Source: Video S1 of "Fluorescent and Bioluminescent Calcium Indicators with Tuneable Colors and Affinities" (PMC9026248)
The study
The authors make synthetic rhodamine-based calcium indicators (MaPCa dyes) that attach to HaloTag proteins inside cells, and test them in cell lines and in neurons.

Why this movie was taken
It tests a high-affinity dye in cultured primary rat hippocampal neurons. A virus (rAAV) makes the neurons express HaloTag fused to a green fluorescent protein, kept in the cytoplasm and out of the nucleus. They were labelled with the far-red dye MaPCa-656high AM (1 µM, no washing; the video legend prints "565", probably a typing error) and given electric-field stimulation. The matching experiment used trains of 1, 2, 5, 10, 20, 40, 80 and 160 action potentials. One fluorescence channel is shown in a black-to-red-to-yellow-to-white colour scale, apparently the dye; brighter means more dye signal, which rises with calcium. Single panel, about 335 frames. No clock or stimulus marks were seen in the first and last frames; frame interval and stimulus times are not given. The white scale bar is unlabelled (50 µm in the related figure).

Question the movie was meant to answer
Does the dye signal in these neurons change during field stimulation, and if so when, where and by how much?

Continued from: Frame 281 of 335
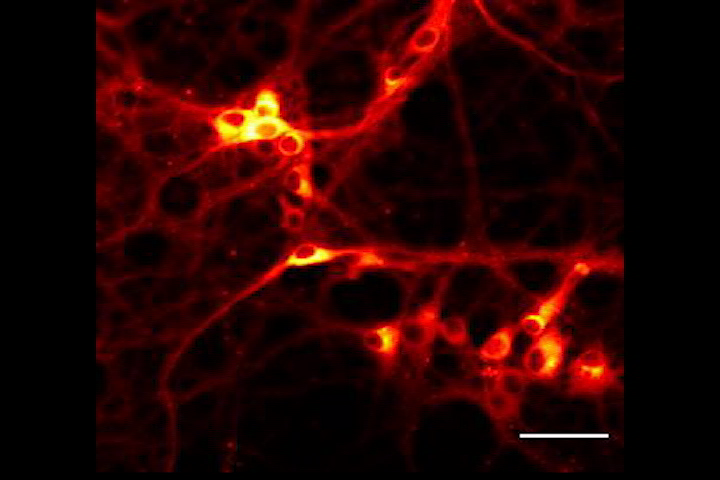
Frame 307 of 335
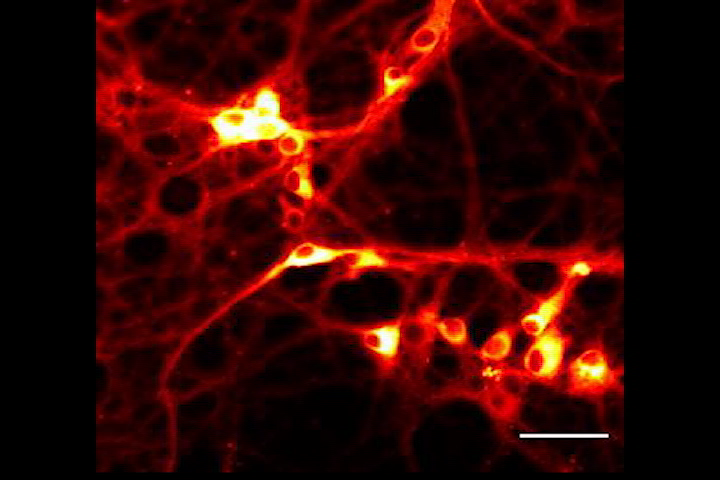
The neurons fire the longest shared volley so far, on schedule and probably the 160-action-potential train. MaPCa signal is flat through frame 300, surges at frame 301 and stays high, still creeping upward, until frame 303 before it falls. Spikes probably invaded most of the arbor and kept calcium channels open for about twice as long as in the previous volley. Fine neurites too dim to reach the top of the display scale peak only a few percent above the last two volleys, so calcium entry there has met its balance with removal or the dye is nearing saturation. Some dim somata do rise further, and even the ringed soma beside the upper cluster gains nearly half, its largest response.

By frame 307 the fine neurites have lost most of their rise, while the left lower soma, the spindle-shaped neuron and the upper cluster stay high. Thin processes have more membrane per volume, so they probably extrude calcium faster. Two neighbouring dim somata also differ: one stays clearly raised, while the other has recovered about four fifths. Many bright somata reach the top of the scale, so their peaks cannot be judged.

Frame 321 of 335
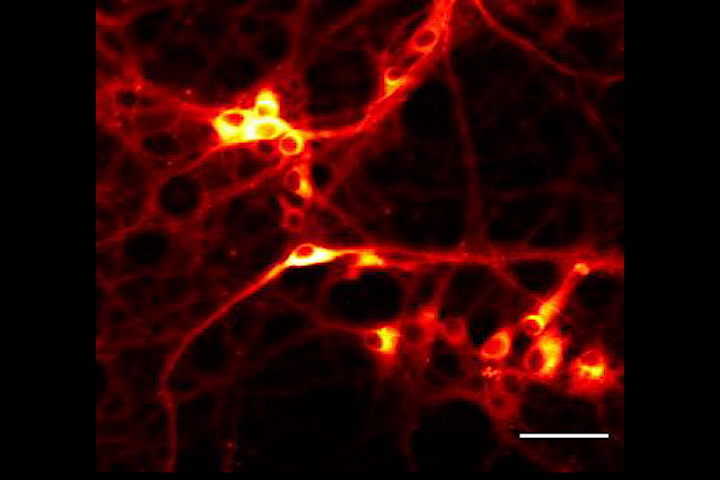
The neurons clear the calcium load from the longest volley, each at its own pace. The dim soma that was still raised at frame 307 loses most of its MaPCa excess by frame 312 and changes little after frame 315. After the previous volley it recovered sooner, so this slower return fits a longer train, a larger load, or both.

The left lower soma falls steadily until about frame 318 and then more slowly; its slow start may be dye or display saturation rather than slow extrusion. The thick process and its tip, the large lower-right soma and the upper cluster fade mostly before frame 315, and the oval soma beside the large one had lost most of its rise even earlier. The spindle-shaped neuron hardly recovers: at frame 321 it is still about a third brighter than before this volley.

Such unequal decays fit pumps and exchangers meeting different loads, with mitochondrial release possibly stretching the tails; bleaching would not select cells this way. Recovery is incomplete in several cells. The left lower soma, upper cluster and far-right soma remain roughly 15–25% above their level before the train, and the ringed soma more than a tenth, with no further decline after about frame 312.

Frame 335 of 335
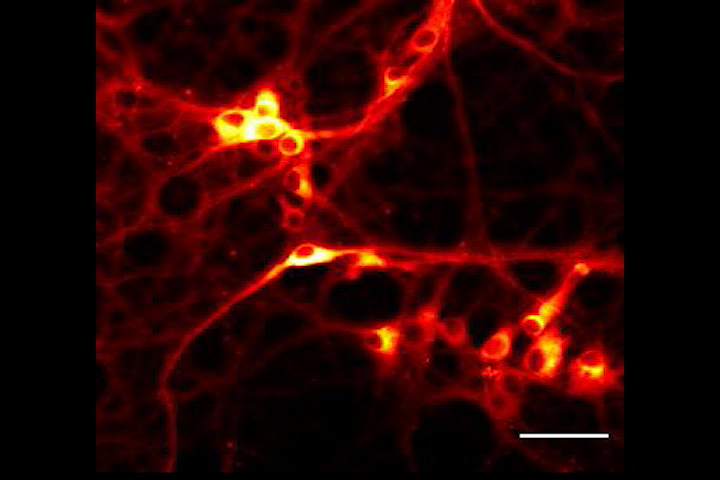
The network is quiet as the movie ends, but calcium has not returned fully to rest. From frame 321 to 335 no soma or neurite shows a new shared MaPCa rise. The left lower soma, the upper cluster and the far-right soma keep fading, by about 5–6%, and the field average falls by a few percent, a slow late phase of clearance rather than bleaching, since these are the cells that were still raised.

At frame 335 the field is still about a tenth above its level before the last train, or a fifth above its level at frame 252. The spindle-shaped neuron and the cell body beside it hold about 30% above their level before the train and barely fall, so their extrusion or store handling is slow, they are still firing, or the dye is near saturation. The ringed soma does not fall at all and edges upward, while the long upper-right process keeps the raised level it reached two volleys ago. Most other cells are within about 10–15% of rest, and the intact rings and neurites show no obvious injury. Whether the raised cells would recover needs a longer recording.

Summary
These cultured hippocampal neurons keep cytosolic calcium low with pumps and exchangers. Spikes open voltage-gated channels, and HaloTag-bound MaPCa brightens as it binds the calcium that enters. The field signal shows eight shared rises, 39–42 frames apart, starting at frames 13, 54, 95, 137, 178, 220, 259 and 301. Their number, spacing and growth fit the series of 1 to 160 action potentials, though no stimulus marks confirm it.

The first five rises lost half their height in about a frame or less and left small tails of a few frames. At frames 259–261 and 301–303 the rise itself stretched to about two and three frames, as expected for longer trains, and recovery slowed. If trains ran near 83 Hz, as in a comparable assay (PMC3796516), a frame would last very roughly 0.6 s; this is a guess. Most neurons recovered well until frame 252, but not after the last trains: at frame 335 the field is about a fifth brighter than at frame 252, and the spindle-shaped neuron and the cell body beside it about 40%.

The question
Yes: the dye signal changes during what is almost certainly field stimulation. Averaged over the field, the displayed signal rises by about 14, 21, 48, 68, 109, 157, 160 and 150% above the baseline just before each train. These are display values, not calibrated ΔF/F, and the last three are blunted in bright cells that reach the top of the scale. Fine neurites that never reach it also level off after the sixth train, at nearly three times rest, so calcium there reaches a balance or the dye nears saturation; later trains lengthen the response more than they raise it. Some dim somata keep growing. Somata, bundles and fine neurites respond together, while the ringed soma and, until frame 220, the spindle-shaped neuron respond weakly. If the first rise is the single-spike train, the dye reports one spike in the field average, but detection in every cell is not shown.

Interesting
1. The spindle-shaped neuron gains under 20% in the first five volleys, then about half or more from the sixth, and clears slowly. It may fire poorly to short trains or buffer calcium strongly, as some interneurons do. The late, slow response is fairly sure; the cause is a guess. Record its spikes electrically, stain afterwards for GABA, parvalbumin and calbindin, and compare a low-affinity MaPCa dye.

2. Resting signal shifts in particular cells. The ringed soma climbs between trains and ends about 45% above its starting level, and a long upper-right process steps up at frame 259 and stays about half again as bright. This could be slow calcium accumulation, store release or renewed firing. The change is sure; its meaning is not. Use the green fluorescent protein on the HaloTag fusion as a calcium-independent reference for focus and thickness, and follow recovery for longer.

3. No shared bursts occur between trains, but one branching arbor brightens alone by about 8% at frames 87–88 and takes tens of frames to fade. It was probably a spontaneous discharge in one neuron. Synaptic blockers may explain why it stayed isolated. Record with and without glutamate-receptor blockers, alongside electrophysiology.

